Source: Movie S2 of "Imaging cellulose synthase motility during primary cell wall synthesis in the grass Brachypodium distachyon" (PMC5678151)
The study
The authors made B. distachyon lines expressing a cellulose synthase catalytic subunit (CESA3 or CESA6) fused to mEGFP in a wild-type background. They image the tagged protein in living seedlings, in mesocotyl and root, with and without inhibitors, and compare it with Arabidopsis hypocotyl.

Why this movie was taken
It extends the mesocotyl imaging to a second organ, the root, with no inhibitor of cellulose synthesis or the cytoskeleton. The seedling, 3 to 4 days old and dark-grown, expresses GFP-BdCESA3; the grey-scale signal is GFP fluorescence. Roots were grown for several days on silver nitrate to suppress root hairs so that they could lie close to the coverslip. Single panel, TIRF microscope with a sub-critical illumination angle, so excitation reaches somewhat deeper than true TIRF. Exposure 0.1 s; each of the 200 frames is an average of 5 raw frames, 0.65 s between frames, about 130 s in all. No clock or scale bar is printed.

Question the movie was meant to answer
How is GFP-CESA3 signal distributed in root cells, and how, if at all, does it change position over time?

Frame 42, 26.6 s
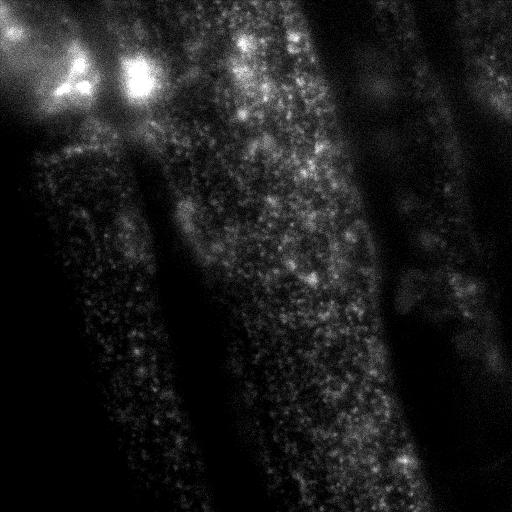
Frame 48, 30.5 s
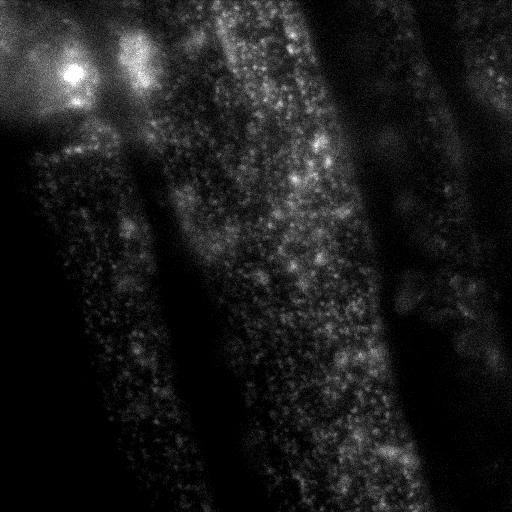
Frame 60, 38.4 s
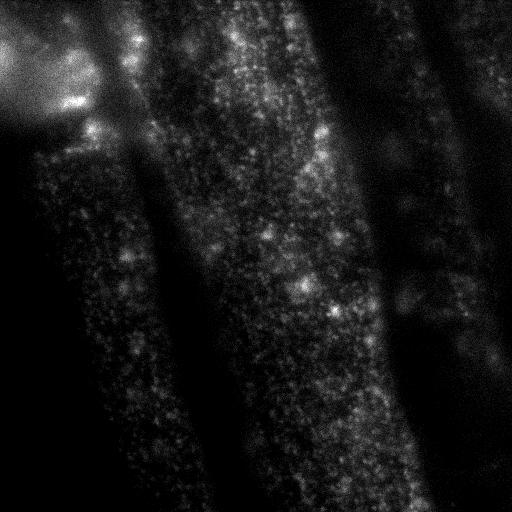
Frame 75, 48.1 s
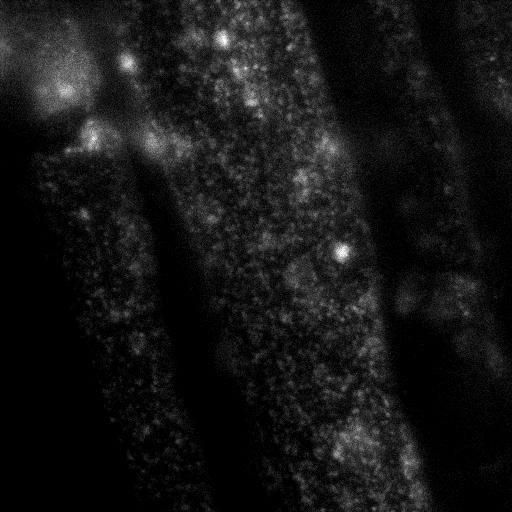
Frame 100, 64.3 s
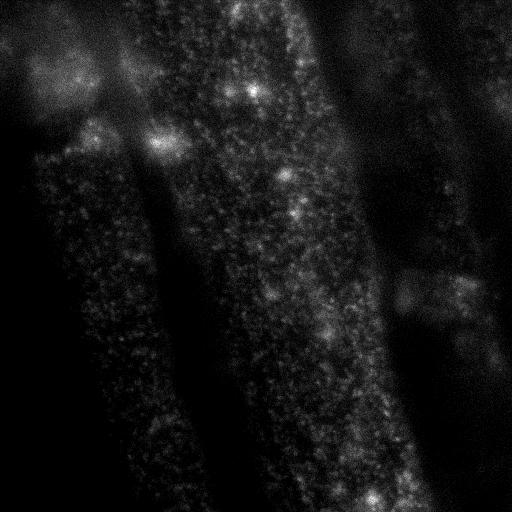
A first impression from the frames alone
Evenly spaced transverse row of non-gliding puncta, exposed or left behind when organelles moved away. Seen: about four puncta of similar brightness and spacing lie across the cell at about 28.6-38.4 s, after the bright bodies above cleared. The notes follow the row, dimming but unmoved, to about 60 s, while nearby puncta shift lengthwise. Longitudinal files lie just below it. Inference: the even spacing and shared immobility suggest a common scaffold, perhaps paused complexes or docked CESA vesicles on a transverse cortical microtubule. Two origins are possible: the row was there but masked by haze, or the passing Golgi group deposited it. The second would link a Golgi pause to placement of membrane CESA.

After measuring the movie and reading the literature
Row of spots is a passing alignment
Four bright cellulose-synthase spots do line up across one grass root cell for about half a minute, but they were visible before the bright bodies cleared and did not stay put together, so they are best read as gliding enzymes that briefly fell into line.

First, what could not be tested: the movie has no microtubule, CSI1 or Golgi marker, so what aligned the spots is unknown, and everything concerns one row in one cell.

In this root cell, GFP-tagged cellulose synthase forms a dense field of spots beneath brighter streaming compartments. The first reader saw four evenly spaced spots across the cell that stayed put after bright bodies left, and proposed a shared scaffold or deposition by passing Golgi.

The spots are real: 10.2, 9.9 and 9.3 pixels apart, similar in brightness, in a shallow arch. The file's 8-pixel compression grid does not explain them.

They were not left behind at 28 s. Four of four are fitted near the same positions in frames 9-16, and streaming bodies cross without leaving new ones. Reduced haze explains when they were noticed. One caveat is that the third spot fades at frames 25-40, so its identity across that gap is inferred.

They do not behave as one fixed unit. In frames 41-96, after drift correction, two of four clearly glide lengthwise: the third at 3.0-3.5 pixels per minute and the second at 1.9-2.3. The fourth shifts sideways without significant lengthwise motion. The first is nearly still to frame 64 and then creeps; it was too poorly isolated for the strict tracker. Independently of drift, the third and fourth separate at 2.52 ± 0.42 pixels per minute, while the first and second are not resolved. Trackable row spots fall at percentiles 23-61 of 95 neighbours, whose median is about 3. The method sees slow particles where expected, 0.81 pixels per minute in the DCB movie against 3.34 in untreated mesocotyl. An ordinary complex moves only about 1.5 pixels in 31 s, easily read as stillness.

Regularity is the best evidence for the reader. With criteria set after seeing the row, such a chain among the 60 brightest puncta appears in 3.5-4% of null draws; with 150 puncta at least one appears in 23-36%, although total chains still exceed the null. For a row chosen by eye this is weak. Four other movies show no clear excess, and lengthwise files show no matching lateral repeat.

The source paper already reports lines of puncta, bidirectional movement and some stationary particles, with root speeds in Fig. 5. Delivery pauses and Golgi-derived compartments are published in Arabidopsis. An individual pause, especially of the first spot, remains possible. A four-spot immobile scaffolded row is not supported; a passing alignment is the best account, inferred at about 75%.

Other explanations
1. Masked by haze, then exposed: largely right about visibility. Spots are present in frames 9-16 and contrast rises later. It does not explain the alignment. About 75% as a contributor.
2. Deposited by a passing Golgi group about 28 s: against it, 4 of 4 spots are fitted in frames 9-16 and kymograph streaks cross without leaving new spots. The return of c after frame 40 could in principle be a new particle. Deposition of the row before frame 1 is untestable. About 3%.
3. Shared scaffold, such as a transverse microtubule holding all four: against it, c-d and a-c separate, and motion in this cell is mostly lengthwise. For it, borderline regularity. About 5% for all four. One or two individually paused spots (a, perhaps d) are not excluded; published delivery pauses last 81 ± 31 s.
4. Lengthwise CESA files at some preferred lateral distance: puncta here do form files, and chains slightly exceed the null early on, but local profiles show no repeat near 9.6 px. About 12%.
5. Compression or camera pattern: spacing is not 8 px and spots move. Under 2%.

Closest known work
Nearest is PMC5678151 (source, opened): same puncta, bidirectional gliding, lines, some stationary particles; it lacks only this particular row, which I do not think is a structure. PMC8745698 (opened, passages): arriving CESA vesicles hold a static pause of 81 ± 31 s, mostly at microtubule sites, then move; similar to the proposed reading, but no arrival-pause-motion sequence is demonstrated here. PMC10656550 (opened, passages): Golgi leave microtubule-associated CESA compartments via stretched tails; no tails seen here. PMC6161165 (opened, passages): particle tracking of complexes near microtubules; method parallel. PMC6382854 (abstract only): CC1 links microtubules at evenly distributed points; not CESA rows. Nothing is left as new.

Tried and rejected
Deposition test by kymograph: no appearance of the row at 28 s. Frame repeats and compression grid: nothing that would make the row. Transverse periodicity of files: none at the row spacing. Chain counts in five windows: excess in frames 1-16 and 45-60, none in 93-108 and 151-166. A first chain test with limits fitted to the row itself was discarded. Strict tracking of the four spots in frames 1-40 failed for all four, and a failed in every window, so early motion rests on the looser fits of a check, in haze. The central-median drift for frames 9-128 in a check (n = 26) disagrees with the left-cell value and was not used. Oryzalin tracking, 2.86 px/min, had more drift and fewer tracks and is not relied on. A check gave no output and was rerun as a check.

